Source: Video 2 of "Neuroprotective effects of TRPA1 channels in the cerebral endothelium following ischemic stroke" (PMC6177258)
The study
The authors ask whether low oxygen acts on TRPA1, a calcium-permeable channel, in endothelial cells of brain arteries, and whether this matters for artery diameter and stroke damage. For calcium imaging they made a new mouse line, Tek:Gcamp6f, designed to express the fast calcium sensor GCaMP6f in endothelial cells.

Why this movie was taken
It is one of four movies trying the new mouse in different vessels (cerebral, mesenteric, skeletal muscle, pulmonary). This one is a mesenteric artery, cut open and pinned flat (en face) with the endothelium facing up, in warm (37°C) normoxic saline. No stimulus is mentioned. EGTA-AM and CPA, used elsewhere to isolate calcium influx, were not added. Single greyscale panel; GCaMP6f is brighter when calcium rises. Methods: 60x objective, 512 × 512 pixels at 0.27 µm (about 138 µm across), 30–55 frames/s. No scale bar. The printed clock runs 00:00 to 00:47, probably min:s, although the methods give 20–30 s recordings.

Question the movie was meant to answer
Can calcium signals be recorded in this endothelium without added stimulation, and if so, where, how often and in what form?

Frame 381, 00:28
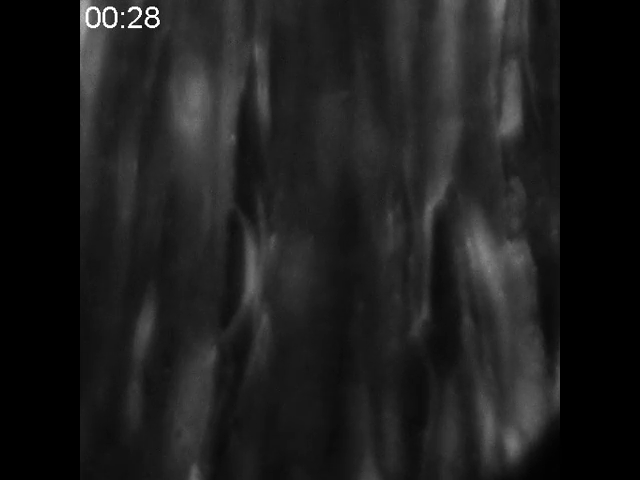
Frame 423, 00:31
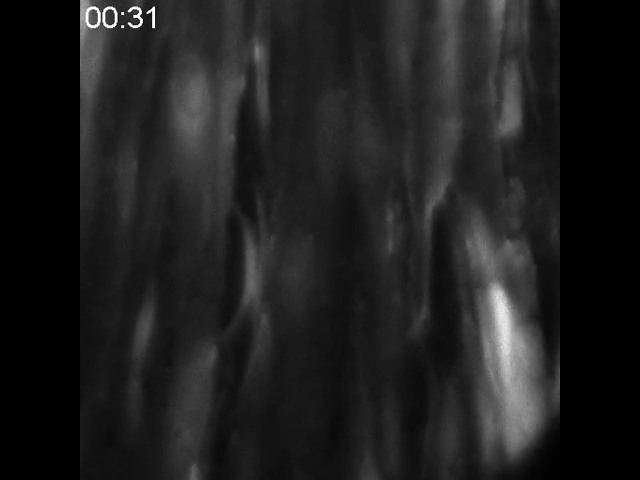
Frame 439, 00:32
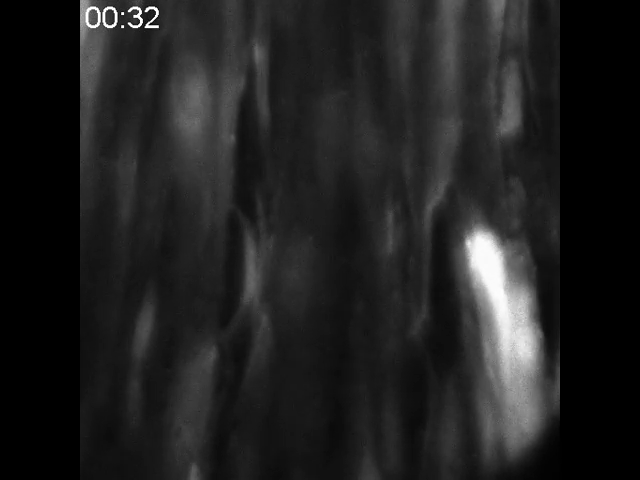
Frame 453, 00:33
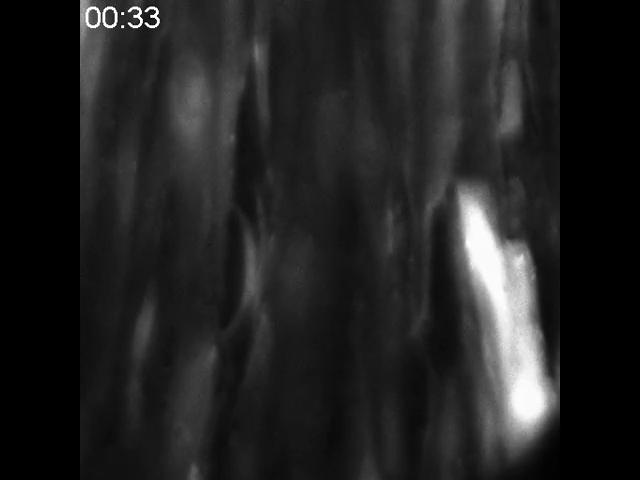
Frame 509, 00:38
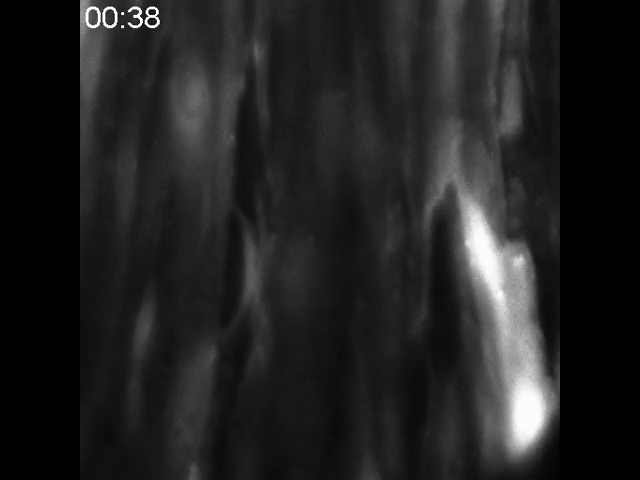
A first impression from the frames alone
The neighbour fires mid-cell 1–2 s after a wave passes, then spreads both ways. Seen: a new patch flares partway along the adjacent strip, 15–20 µm behind the first cell's front, and grows toward the sheet margin and toward a blunt edge. Simple passage through an end-to-end junction would light the neighbour from one end; lateral hand-off at one spot is different. The patch lies within a few micrometres of an edge site that was raised for the first 7 s and flickered near 14 s. Inference: a weak signal from the first cell (IP3, calcium, or a released agonist) may ignite only a sensitised release site. Coincidence, or one folded cell, remains possible.

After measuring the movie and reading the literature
A calcium wave may set off its neighbour
In an unstimulated mouse artery lining, about 1.5 seconds after a calcium wave ran up one strip, the strip beside it lit up partway along its length and its own wave ran off in both directions; this was seen clearly once, and whether the first wave caused it is untested.

Three tests that the explanation needs could not be run: strip identity, a block of cell-to-cell signalling, and pairing against chance. What follows rests on one clear event.

A calcium wave climbs one endothelial strip (A) near the cut margin of an unstimulated mesenteric artery. The reader saw the adjacent strip (B) flare partway along and spread both ways, and the pixels bear this out. A runs from the lower tip at 13-14 µm/s and passes y=325 at frame 413. B ignites beside that level, steepest at frame 433, about 1.5 s later by the printed clock, when A's front is about 24 µm ahead. B's fronts then run down at 19 µm/s, opposite to A, and up at about 20 µm/s to a blunt end. Low down, the strips differ by tens of frames across a sharp line; at y~300-350 timing passes smoothly from A into B. Glare cannot make a sharp backward front, and drift and repeated frames are absent.

The explanation is less secure. The edge site has a history: raised for 7 s, a flicker at 14 s, a puff at frames 397-411. But the puff starts before A draws level, and ignition begins on B's A-facing flank, 5-6 µm from the site centre, reaching the edge last. The site may only mark an excitable neighbourhood. Dim light in lower B, unignited for seconds, cannot show sub-threshold transfer, because the first wave has a similar lagging skirt.

Video 3 offers one partial repeat: a patch in a neighbouring strip flares as a wave draws level and spreads both ways, and the strips decay at different times. But that patch was already active, and saturation hides the delay. Over both movies the neighbour followed 2 of 5 large waves (1 clear, 1 partial), so hand-off is not automatic.

I favour sideways hand-off between separate or narrowly joined strips (about 55%). One folded cell (25%) is supported by the smooth timing, similar decay and lack of a visible border; coincidence (15%) by the early puff. Cause and messenger are untested.

In the text passages, Figs 1-2 and supplementary files examined, the source paper does not report this. The nearest paper opened, PMC6341391, already describes spontaneous waves, recurrent sites and rare spread to neighbours in unstimulated rat mesenteric endothelium; evoked relay is established (PMC12243451; PMC9328419). What is left as new is the geometry of a single event.

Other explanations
1. One folded or slit cell whose wave turns round through a bridge at y~300-350: about 25%. FOR: continuous isochrones there, similar late decay slopes, a cut margin where tissue may fold, no clear border at that level. AGAINST: sharp timing border lower down, a blunt upper end to B, faster fronts in B. Not testable without a border label or focal stack.
2. Coincidence, B firing on its own: about 15%. FOR: its edge site flickered several times and its last puff (397) began before A drew level; the Video 3 patch was also active beforehand. AGAINST: ignition is contiguous with A's flank, not centred on the site; few large events occur (two separate initiations in 47 s). One event cannot be tested against shuffled times.
3. Glare, out-of-focus light, saturation or display scaling: about 3% for the main event, but likely contributing to the early dim rise in lower B. AGAINST: B's own fronts and peaks, negligible drift.
4. A shared stimulus or local movement: about 2%. No drift; the order is progressive.

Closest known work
PMC6341391 (opened in passages): nearest. Unstimulated en face rat mesenteric endothelium; waves crossing part or all of a cell, one site firing events of varied size and spread, and 'on rare occasions' events appearing to spread to neighbouring cells. Same: tissue, absence of stimulus, recurrent sites, rare spread. Left as new: only the geometry of one event - a mid-length sideways start, about 1.5 s late, running partly backwards - in a mouse sensor line.
PMC12243451 (opened in passages): uncaged IP3 in intact resistance arteries; proposes regenerative spread by IP3 engaging a Gq/11-coupled receptor in the adjacent cell, not diffusion through gap junctions. Differs: evoked, many cells; no entry point within the neighbour in the passages read.
PMC9328419 (opened in passages): acetylcholine- or IP3-evoked waves propagate regeneratively within and then between mesenteric endothelial cells. Differs: evoked, tests connexin blockers.
PMC3531288 (abstract only): calcium waves in cultured endothelial chains and T-junctions after mechanical stimulation.
PMC6692577 (abstract only): TRPV4 entry triggers IP3-receptor release in endothelium.

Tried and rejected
- Whole event as glare: rejected by B's own fronts and the timing jump.
- Edge site as exact ignition point: came out against; 5-6 µm offset, edge centre late, puff before A's arrival.
- Slow dim rise in lower B as proof of sub-threshold transfer: set aside, because the first wave shows the same lagging skirt.
- Drift, repeated frames: excluded.
- Visible border line between A and B: not found at the ignition level.
- Timing inside the Video 3 patch: unreadable through saturation and its early raised signal.
- Chance pairing, border label, blockers: cannot be run on these files.
- Literature on mid-cell sideways ignition: 8 searches, nothing exact in the hits; this is a limited search.

